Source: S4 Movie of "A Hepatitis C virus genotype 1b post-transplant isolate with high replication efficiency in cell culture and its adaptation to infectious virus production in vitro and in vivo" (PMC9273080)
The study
The authors work with a genotype 1b HCV isolate from a liver transplant patient, grow it in human hepatoma cells, and compare its replication, virus production and spread with those of other HCV strains.

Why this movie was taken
It is one of several live-imaging examples from the virus spread assay. HCV-positive "donor" Huh7-Lunet CD81 cells carrying a GFP reporter (green) are cultured with initially uninfected "recipient" cells carrying an mCherry reporter (red). The virus here is JC1, a genotype 2a chimera used as reference. Each reporter is a fluorescent protein with a nuclear localisation signal, anchored to mitochondria through MAVS; the HCV protease NS3-4A can cut it free, so signal in the cytoplasm means no cleavage detected and signal in the nucleus marks an HCV-positive cell. No antibody treatment is mentioned for this movie. Single merged view, one image every 30 min for 72 h; printed clock in h:min:s. Scale bar 20 µm.

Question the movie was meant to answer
Does the reporter location change in any recipient cell, when, and where are donor and recipient cells relative to each other over time?

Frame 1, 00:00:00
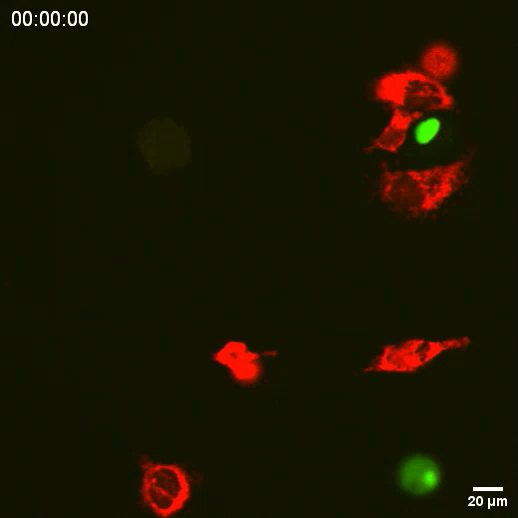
The hepatoma cells here report HCV infection from the inside. In each one, a fluorescent protein with a nuclear localisation signal is held on mitochondria by its MAVS tail. HCV enters hepatocytes using CD81 and other receptors, and its RNA is translated into a polyprotein. The NS3-4A protease released from it also cuts MAVS, which in natural infection blunts interferon signalling. Here the same cut frees the reporter to enter the nucleus, so a nuclear shift in a recipient would mean that virus has entered and made active protease, some time after the transmission itself.

At the start, one donor is clearly HCV-positive, with GFP concentrated in a compact oval nucleus. It lies within a cluster of recipients, close enough for contact or short-range spread of particles. Those recipients with readable nuclei keep mCherry in a mitochondria-like cytoplasmic network around a darker nucleus, as do the isolated cell far below and, less clearly, the elongated one, so no cleavage is detected in them yet. A second GFP cell, far from the cluster, is round with diffuse signal and one bright spot; it may be dividing, poorly attached or dying. The rounded mCherry cell atop the cluster and the compact, saturated pair can't be scored reliably.

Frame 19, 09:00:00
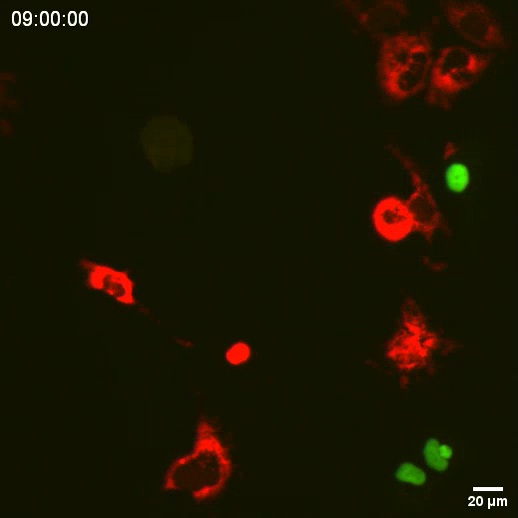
Over these nine hours the recipients move and divide, but none with a readable nucleus shows cleavage. That fits either no infection or infection too recent to have made enough protease; in Huh-7.5 cells, NS3 staining at 6-12 h after infection still needed signal amplification [PMC4378894]. The small recipient comes against the cluster donor at about 3.5–5 h, its mCherry edge abutting the GFP nucleus. That nucleus lies inside unlabelled donor cytoplasm, so the two cells must touch or overlap. The recipient then settles against the large recipient, its nucleus still dark, and a trailing process is cut off as an mCherry fragment beside the donor by 6 h.

The distant donor was in mitosis: by 1.5 h its diffuse GFP had resolved into two sets of nuclei, as expected when freed reporter is re-imported after the envelope reforms. Both daughters are therefore HCV-positive. One has a lobed nucleus beside a compact bright body; that body was already present in the rounded mother, so it is probably an older micronucleus that kept its envelope. The rounded cell atop the cluster was probably mitotic too, with two cells there by 2.5 h. The upper recipient rounds at 6 h and splits by 6.5–7 h into cells with cytoplasmic mCherry; the large recipient is now rounding, probably for mitosis.

The saturated pair separated into a migrating cell with cytoplasmic reporter and a compact, stationary body, probably dying, though nuclear mCherry can't be excluded.

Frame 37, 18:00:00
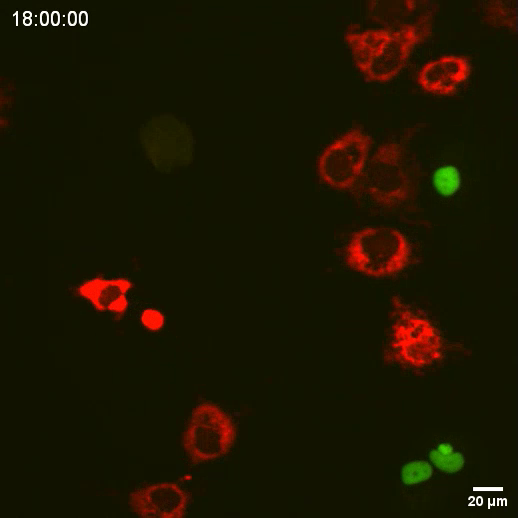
Recipients keep proliferating without detectable NS3-4A activity. The large recipient that was rounding did divide, giving an upper and a lower daughter by 10 h, and the isolated lower cell rounds at 13.5 h and is two cells by 14 h. All four daughters hold mCherry around dark nuclei. Mitosis makes this a useful test: freed reporter should re-enter the reforming nuclei, as in the GFP daughters, but here it evidently stays mitochondrial.

Around the cluster donor, which stays nearly in place, the dim small recipient remains nearest, with the upper new daughter against its far side; the lower daughter's nucleus lies about 62–65 µm from the donor's. No nuclear shift is seen in the dim cell, though its weak signal limits scoring. By 18 h recent infection remains possible, since entry, translation and protease build-up take many hours.

The compact body, which had stayed put, now travels about 60 µm toward the bright migrating cell, with a short process pointing that way until about 15 h. It may be crawling or pulled by a tether; its viability and reporter location remain unclear.

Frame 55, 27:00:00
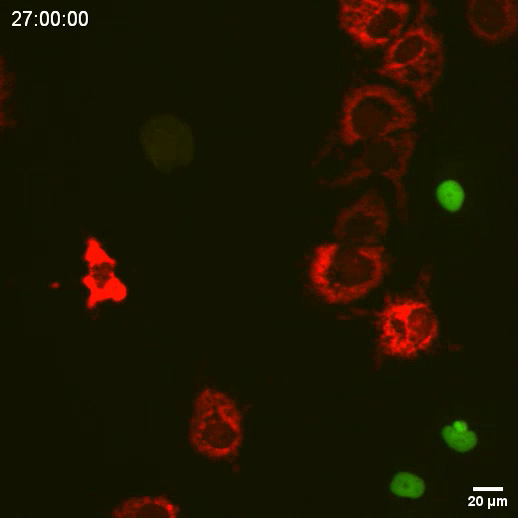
No recipient shows a clear nuclear shift, even though the one nearest the cluster donor has now passed through mitosis. That dim cell becomes two compact daughters by 21 h, briefly brighter, probably because rounding packs their mitochondria together. By 22.5 h they hold mCherry around dark nuclei, then spread against the two larger recipients. This makes the weakly labelled cell easier to score and argues against much free reporter in it; early infection below the cleavage threshold remains possible.

The donors stay HCV-positive with nuclear GFP. The cluster donor hasn't divided, and the distant daughters move from about 20 to nearly 50 µm apart.

The bright recipient between these donors shows moderate mCherry over its nucleus, but the surrounding cytoplasm is brighter; out-of-focus mitochondria could explain this, so it needs watching.

The compact body reaches the migrating cell by 24 h and then stays on it as a rounded knob, moving with it. Adhesion or engulfment is therefore more likely than fusion; the migrating cell's nucleus remains darker than its cytoplasm.

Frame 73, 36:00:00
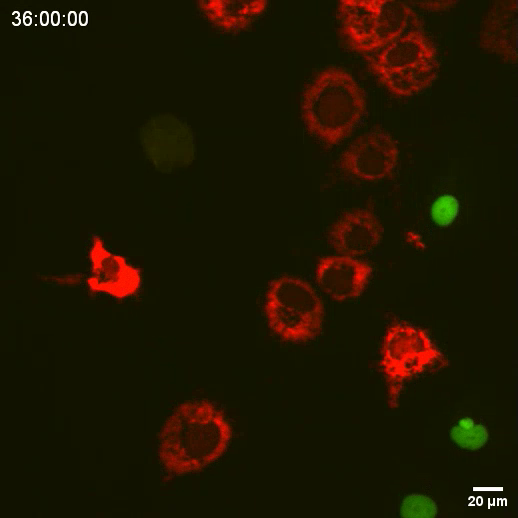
The recipients still show no clear NS3-4A cleavage, and another has passed the mitotic test. The large recipient beside the bright one is a single cell at 30 h, then splayed into two by 31.5 h. By 33 h its daughters hold mCherry around dark nuclei, so little reporter was free to be re-imported. The dim daughters nearest the cluster donor, about 60 µm from its nucleus, also stay negative after more than 13 h of scoring.

The bright recipient remains the one to watch. It detaches from the cluster and crawls toward the distant donors, to about 70 µm from the nearer nucleus. Its nuclear mCherry looks somewhat stronger, but the whole cell brightened as it contracted, and the cytoplasm stays brighter. Early cleavage and overlying mitochondria both remain possible.

A small mCherry patch without a nucleus appears by 34.5 h beside the cluster donor, within about 30 µm of its nucleus. It is probably a shed recipient fragment, perhaps on or inside the donor's unlabelled cytoplasm; it isn't evidence of infection.

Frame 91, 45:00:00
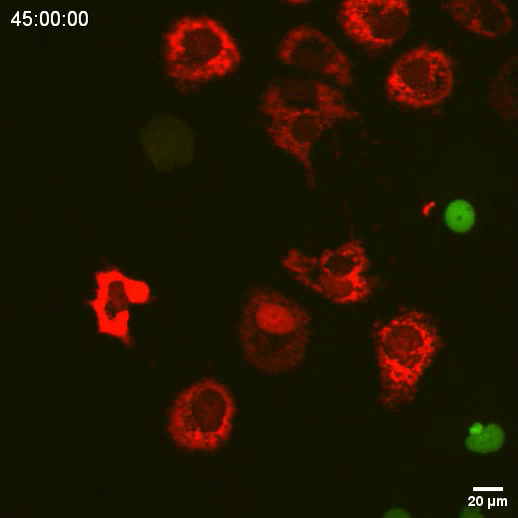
One recipient now becomes HCV-positive: active NS3-4A is cutting the reporter off its mitochondria, and the freed mCherry is imported into the nucleus. This cell, one of the two daughters of the 31.5 h division, has a dark nucleus to about 39 h, is equivocal around 40.5–42 h, and is clearly nuclear by 43.5 h. By 45 h its cytoplasmic network has faded, the reciprocal change expected of cleavage. It neither divides nor collapses meanwhile, so envelope breakdown or death is unlikely.

Its ancestry leads back to the large recipient beside the cluster donor at 0 h, through the lower daughter of that cell's first division. The upper daughter of that same division divides at 38.5–39 h, and its progeny keep dark nuclei. Infection after the first division would explain this split, though unequal inheritance remains possible.

The converted nucleus lies about 115–140 µm from the cluster donor's over this interval, with other recipients nearer but still negative. Transmission must precede detectable cleavage, so this distance doesn't reveal the route. Its sister overlaps a dim neighbour; mCherry over the sister's nucleus roughly doubles by 45 h, against about a one-quarter rise in a negative recipient, so cleavage may be starting there too.

The bright recipient remains ambiguous. The lower distant donor rounds at 40.5 h and yields two GFP-positive nuclei. The mCherry fragment travels with the cluster donor, suggesting attachment or uptake.

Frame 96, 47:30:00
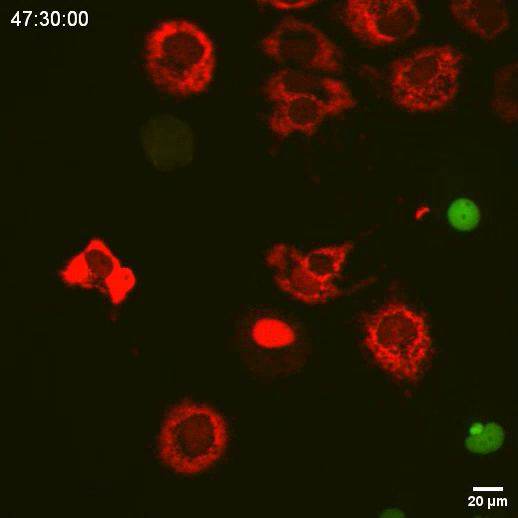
The newly HCV-positive recipient is completing its reporter switch, as NS3-4A now cuts mCherry off the mitochondria faster than new reporter can be made and anchored there. Its cytoplasmic signal fades steadily to a faint haze by 47:30 while its oval nucleus brightens, as expected if one pool is moving by import. From the equivocal stage at 40.5–42 h this took roughly 6 h, which suggests protease building up in a cell infected earlier; the shift doesn't date viral entry. The cell stays spread with an intact nucleus.

No second recipient clearly converts. The likely sibling, about 40 µm away nucleus to nucleus, has moderate mCherry over its nucleus, but mitochondria surround or overlie it and the signal doesn't clearly rise. The bright recipient likewise keeps its cytoplasmic network; with no progression while its neighbour switched fully, overlying mitochondria become more likely than cleavage. The nearest visible donor nuclei are now about 150 µm from the converted one.

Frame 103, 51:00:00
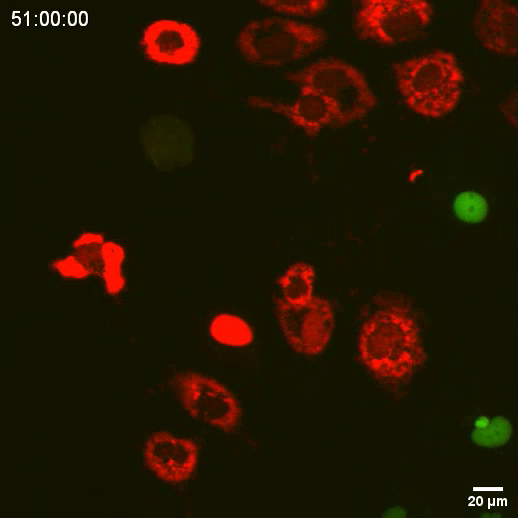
A second recipient is now becoming HCV-positive: the sibling of the converted cell. As its dim neighbour slides off it, mCherry fills its oval nucleus and, by about 50 h, is brighter there than in the thinning cytoplasmic network. The separated neighbour's nucleus stays dark, so overlap no longer explains the signal. Cleavage is still partial, since some network remains. Nuclear dominance lags the first cell's by roughly 6–8 h, and the sibling's nuclear signal had begun rising before 45 h. That seems short for a full cycle of release, entry and protease build-up, so shared exposure or inheritance from an infected mother is more likely than spread between them.

The first converted cell has lost nearly all cytoplasmic mCherry, and its nucleus moves nearly 30 µm. The lower recipient divides at 48–49 h; both daughters keep dark nuclei despite lying near it. The upper-left recipient is rounding, probably for mitosis.

The mCherry fragment drifts to about 40 µm from the donor nucleus, weakening the case for uptake.

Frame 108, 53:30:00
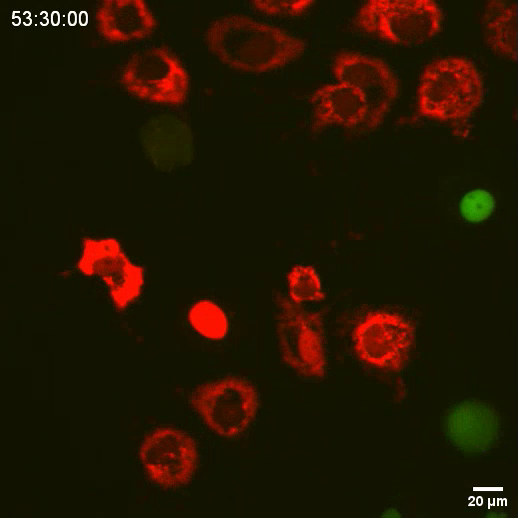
The second conversion advances: NS3-4A goes on freeing reporter in the sibling, though its mitochondria aren't yet empty. Over these two and a half hours mCherry over its nucleus rises by roughly a sixth while the network thins by about a quarter. The cell elongates meanwhile, so some of the nuclear rise could come from thickening. The first converted cell keeps its mCherry nuclear and moves roughly 15–20 µm.

No other recipient clearly converts. The upper-left cell was indeed in mitosis: it is two cells by 51:30, both with dark nuclei as they spread. The lower daughters also stay negative, and the bright recipient remains ambiguous.

The lobed-nucleus distant donor probably enters mitosis at 52 h, when GFP spills through the whole cell before it rounds. The compact bright body, probably a micronucleus, holds GFP until about 53 h, just as it stayed distinct in the mother's mitosis at 0 h; its envelope evidently breaks down later than the main one. The cell is still undivided.

The mCherry fragment drifts away from the cluster donor to a recipient's protruding edge and is no longer distinct by 53:30; capture or loss of focus could explain this.

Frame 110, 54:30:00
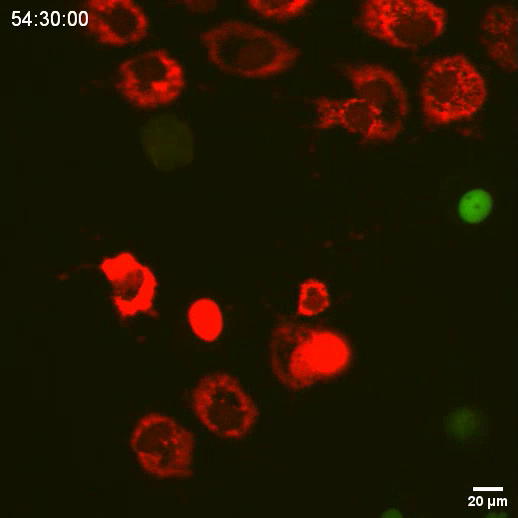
The bright recipient with ambiguous nuclear signal has abruptly rounded, probably to enter mitosis. By 54:00 its spread mCherry network has become a saturated sphere about 30 µm wide, some 35 µm nearer the likely sibling and overlapping it, as if the loosened cell was pulled or rolled there. The brightening probably reflects mitochondria packed into a thicker cell; it isn't evidence of NS3-4A cleavage. If daughters form, mCherry in their reforming nuclei would support cleavage and dark nuclei would argue against it. Detachment or death can't yet be excluded.

The likely sibling still has mCherry in its nucleus at 54:00, but by 54:30 the sphere's glare prevents comparing signal levels. The first converted cell stays nuclear, and no other recipient converts.

The rounded distant donor loses most of its GFP signal by 54:00 without visibly dividing. It may have lifted out of focus, but leakage of soluble reporter from a dying cell is also possible.

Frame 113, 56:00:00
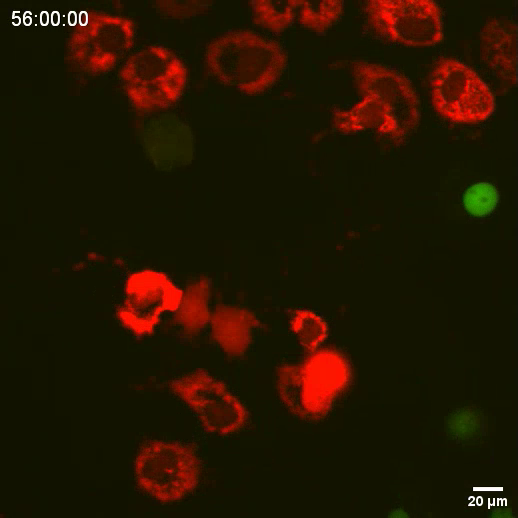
The first converted recipient divides, potentially turning one HCV-positive cell into two without a new round of virus entry. Its oval nucleus still holds concentrated mCherry at 55:00. By 55:30 the reporter has spread into a dim, blurred, rounded cell, as expected when the nuclear envelope breaks down and the cell lifts out of focus. By 56:00 two adjacent cells, about 30 µm apart, carry diffuse mCherry with no mitochondrial network. This supports a freely soluble reporter; loss of nuclear localisation here isn't reversal of infection. Re-import hasn't yet become visible. One daughter abuts the intensely labelled migrating recipient, whose nucleus remains darker than its cytoplasm.

Beside the sphere, the sibling's own nucleus becomes visible again and strongly bright: by 55:30 it shows as an oval within its faint network, and by 56:00 it merges with the sphere into one elongated outline. The sphere's glare fades within about 10 µm of its rim, so it can't account for all of this. The small recipient beside the sibling stays negative. An upper recipient divides by 55:30, and its daughters, partly outside the field, show no clear nuclear mCherry. The dim distant donor remains diffuse and undivided, making ordinary mitosis less likely.

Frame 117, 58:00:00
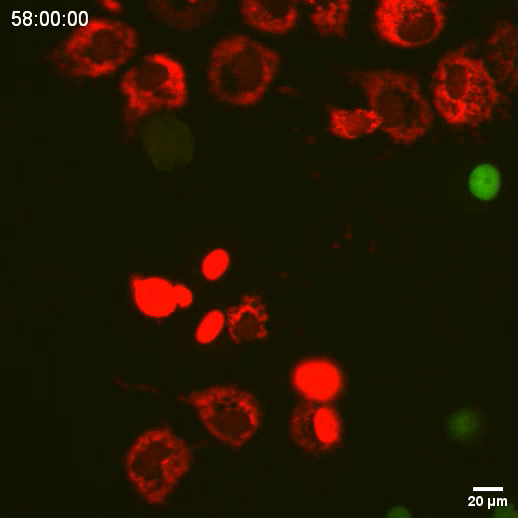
The first converted recipient has become two HCV-positive cells. Their nuclear envelopes have evidently reformed and freed mCherry is being imported: by 56:30 each daughter has a compact oval nucleus, which brightens through 57–58 h as the cytoplasmic haze disappears. The nuclei move from about 20 to 40 µm apart. Import takes under an hour, so the earlier slow conversion probably reflected cleavage rather than transport.

The sibling's conversion is now far advanced. The round sphere separates from it by 58:00, leaving an intensely labelled oval nucleus in a faint mCherry network, in the place where the sibling's filling nucleus has been since before the sphere arrived. The bright recipient has stayed round for four hours, making ordinary mitosis less likely than arrest, detachment or death.

The migrating recipient contracts at 57:30, probably entering mitosis, with a rounded knob still on one flank; it is unscorable. The knob is probably the compact body it met earlier. The small recipient crawls about 40 µm to lie against one positive daughter, its nucleus still dark.

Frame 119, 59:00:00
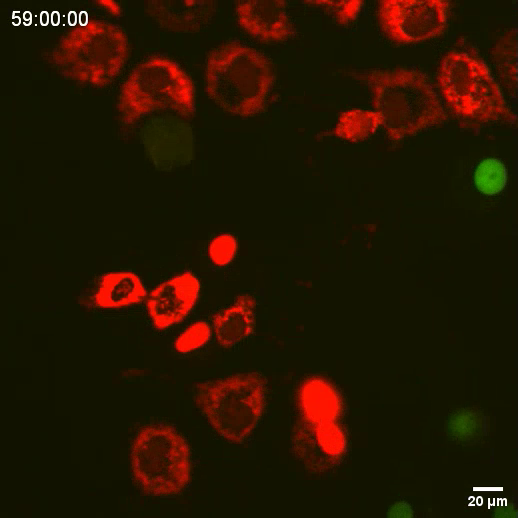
The migrating recipient was dividing, and its daughters pass the mitotic test without detectable NS3-4A cleavage. By 58:30 the cell is two joined bodies, and by 59:00 two spreading daughters remain linked by a thin neck, probably the intercellular bridge. The rounded knob lies on the far side of one daughter from this neck, so it is no part of cytokinesis; that daughter has probably inherited the attached compact body. Intense mCherry surrounds both dark nuclei, crossed in places by patches that are probably overlying mitochondria. One daughter lies about 30 µm, nucleus to nucleus, from an HCV-positive cell, so proximity hasn't yet produced detectable infection.

The positive daughters keep mCherry in their nuclei as they separate from about 40 to 60 µm. The small recipient remains beside one, still negative.

The faint network around the sibling's intense nucleus dims further, consistent with continuing cleavage. The neighbouring rounded body elongates and presses against that nucleus. The cluster donor stays nuclear.

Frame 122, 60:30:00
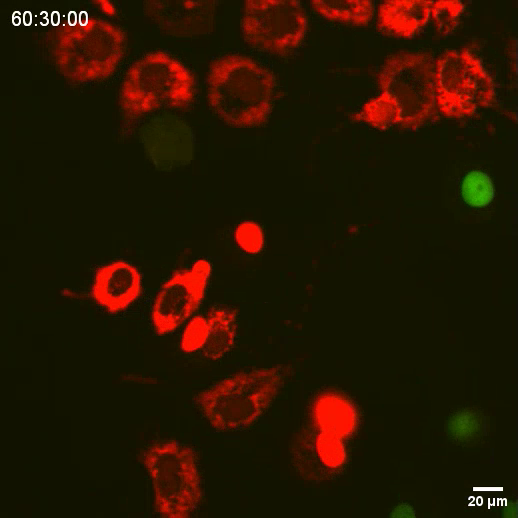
The strongly labelled recipient daughters have finished separating: the thin neck between them is gone by 59:30, consistent with abscission, and as they spread their nuclei show up more clearly dark. The patches seen over them were therefore probably mitochondria, supporting the absence of detectable NS3-4A cleavage. One daughter carries a rounded knob facing the upper HCV-positive cell. It may be a bleb or the compact body the mother met earlier.

The small recipient is now the closest test of local spread. It moves against the lower HCV-positive daughter until their nuclei lie about 15 µm apart, yet it keeps a punctate mCherry network around a dark nucleus. Ninety minutes is too short to exclude new infection. The positive daughters remain nuclear, now about 75 µm apart.

The likely sibling's nucleus stays intense beside a fading network. The adjoining body has stayed compact for over six hours without evident division, favouring arrest or death. At the upper edge, a recipient rounds by 60:00 and probably divides by 60:30, without clear nuclear mCherry.

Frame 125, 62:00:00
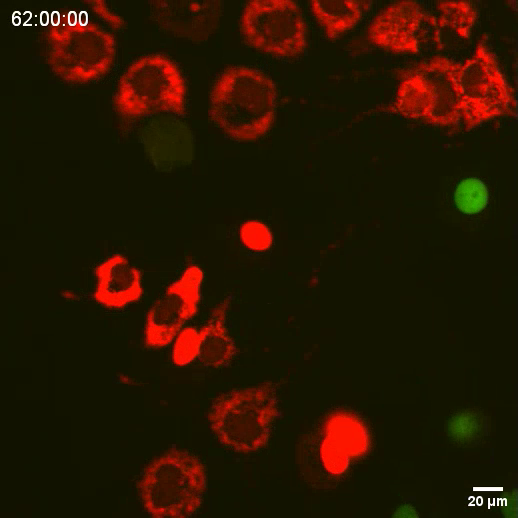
The infection pattern holds: no further recipient clearly converts, while the sibling continues to lose mitochondrial reporter. The faint mCherry network beside its intense nucleus thins to little more than haze by 62:00, nearing the first converted cell's endpoint and implying sustained NS3-4A activity. The adjoining round body slides further against that nucleus and has now stayed compact for about eight hours, without dividing.

The small recipient and the lower HCV-positive daughter move together, nuclei 15–20 µm apart. It extends a process but keeps its perinuclear network and dark nucleus. About four hours of close proximity is probably too brief for a new infection to show. The positive daughters stay nuclear and drift to roughly 85 µm apart.

At the upper edge, the two presumed daughters spread without clear nuclear mCherry, supporting division without detectable cleavage. Near the cluster donor, a small compact recipient crawls over a larger neighbour; mCherry fills its centre, but overlap and its thickness prevent scoring.

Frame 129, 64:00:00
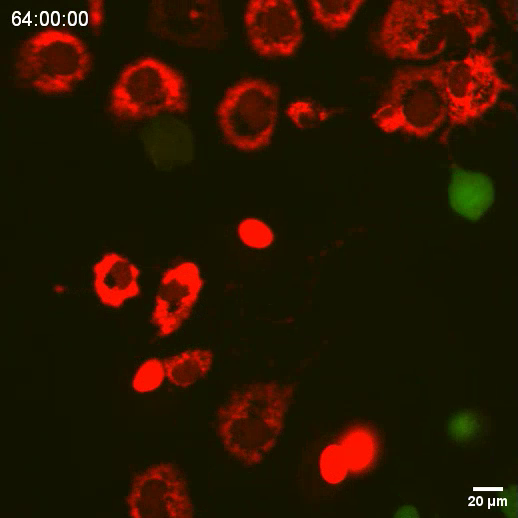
The cluster donor finally appears to enter mitosis. Its GFP is tightly nuclear through 63:30, then by 64:00 fills a dimmer, angular body about 30 µm across, as expected when the nuclear envelope breaks down and releases soluble reporter. Nuclear rupture in a dying cell isn't excluded until daughters form. The spill also shows the donor's otherwise unlabelled body, with a tip pointing toward a thin mCherry strand from the recipients above, so contact there is plausible.

The compact recipient beside that cluster becomes two small bodies by 63:00, about 55 µm apart by 64:00. Division is most likely, though cell fragmentation is possible; the outer body has a dark centre, so earlier doubts about nuclear mCherry weaken.

The small recipient travels some 30 µm with the lower HCV-positive daughter, staying dark-nucleated after six hours nearby. The positive daughters are now about 120 µm apart. The likely sibling's network is almost gone, completing its switch; no other recipient converts.

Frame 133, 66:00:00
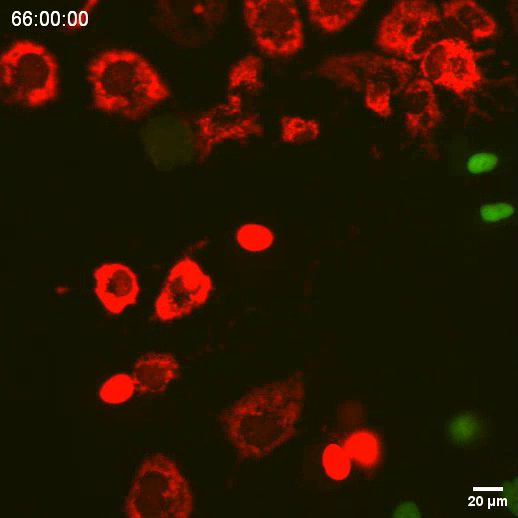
The cluster donor was in mitosis, and its HCV-positive state passes to both daughters. GFP fills two touching round bodies at 64:30, then by 65:00 is concentrating in two nuclei, with a faint strand still between the cells. The nuclei sharpen by 66:00, about 35 µm apart, consistent with re-import of freed reporter and ruling out nuclear rupture. Faint GFP in the upper daughter's cytoplasm reaches the recipients' edge at 65:00, making contact likely.

The recipient nearest that edge divides too. It contracts around a dark centre at 65:00 and has become two spreading cells by 65:30, without clear nuclear mCherry, so detectable NS3-4A cleavage is absent despite a nearby donor. Another upper recipient becomes two irregular cells by 66:00; neither can yet be scored securely.

The small recipient follows the migrating HCV-positive daughter, briefly separating, with its nucleus still darker than its network. The round body beside the likely sibling shrinks abruptly by 65:00 as a faint mCherry body appears nearby, favouring blebbing or death, though a focus change remains possible.

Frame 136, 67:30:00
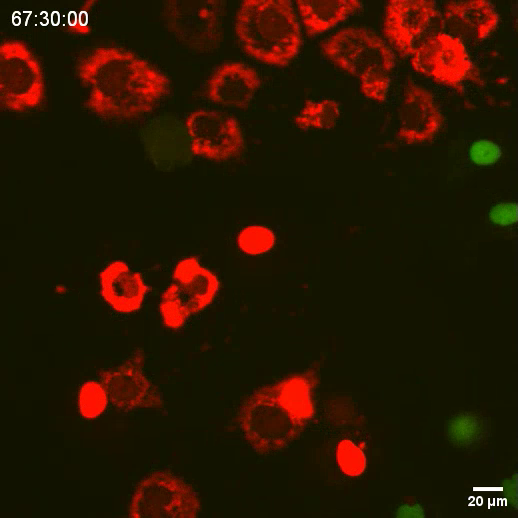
The compact body, probably the rounded bright recipient, comes away from the likely sibling and reveals an independent HCV-positive nucleus. It shifts about 40 µm within half an hour, then another 15–20 µm by 67:30, ending on the edge of the large lower recipient. Such a jump fits a loosely attached cell or corpse dragged by its neighbours or drifting, although its sharper, more angular outline leaves re-adhesion or early engulfment possible. The oval nucleus left behind keeps intense mCherry beside only a few specks, so it is most likely the sibling's. The lower recipient's nucleus stays dark despite the contact.

Both irregular upper cells spread around dark nuclei, confirming a division without detectable NS3-4A cleavage, and the recipient nearest the donor daughters also stays negative. The donor nuclei move to about 43 µm apart.

The small recipient stays beside the lower positive daughter, nuclei about 25 µm apart. Its network is dimmer, but its nucleus hasn't brightened, so conversion isn't supported.

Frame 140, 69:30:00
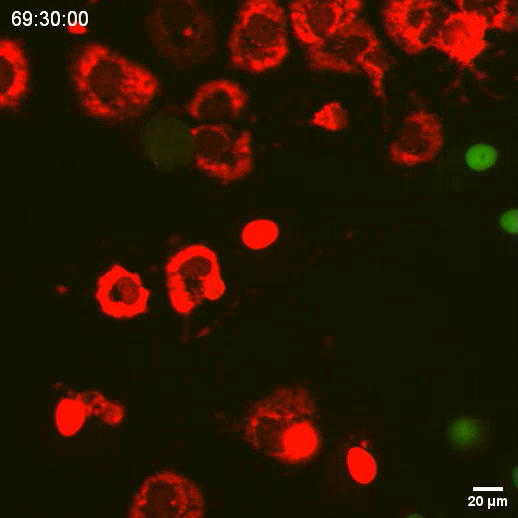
The small recipient that has followed the lower HCV-positive daughter for about 11 h contracts and may be dividing. It withdraws its processes by 68:30, still with mCherry around a dark nucleus, compacts by 69:00, and by 69:30 forms two joined lobes. Blebbing or death remains possible. The outer lobe is fairly evenly filled, but a thickened cell would look the same, so this isn't yet evidence of NS3-4A cleavage.

The presumed bright recipient stays attached to the large lower cell, rounding again and travelling about 30 µm around its nucleus, which stays dark. This favours adhesion or engulfment over free drifting. The knob on a strongly labelled daughter likewise sweeps around that cell's nucleus, so it is more likely a carried or ingested body than a bleb. In its sister, the darkest hole lies beside a nucleus with moderate mCherry; overlying mitochondria are likely, but early cleavage isn't excluded.

All three HCV-positive recipients stay nuclear; no other recipient clearly converts.

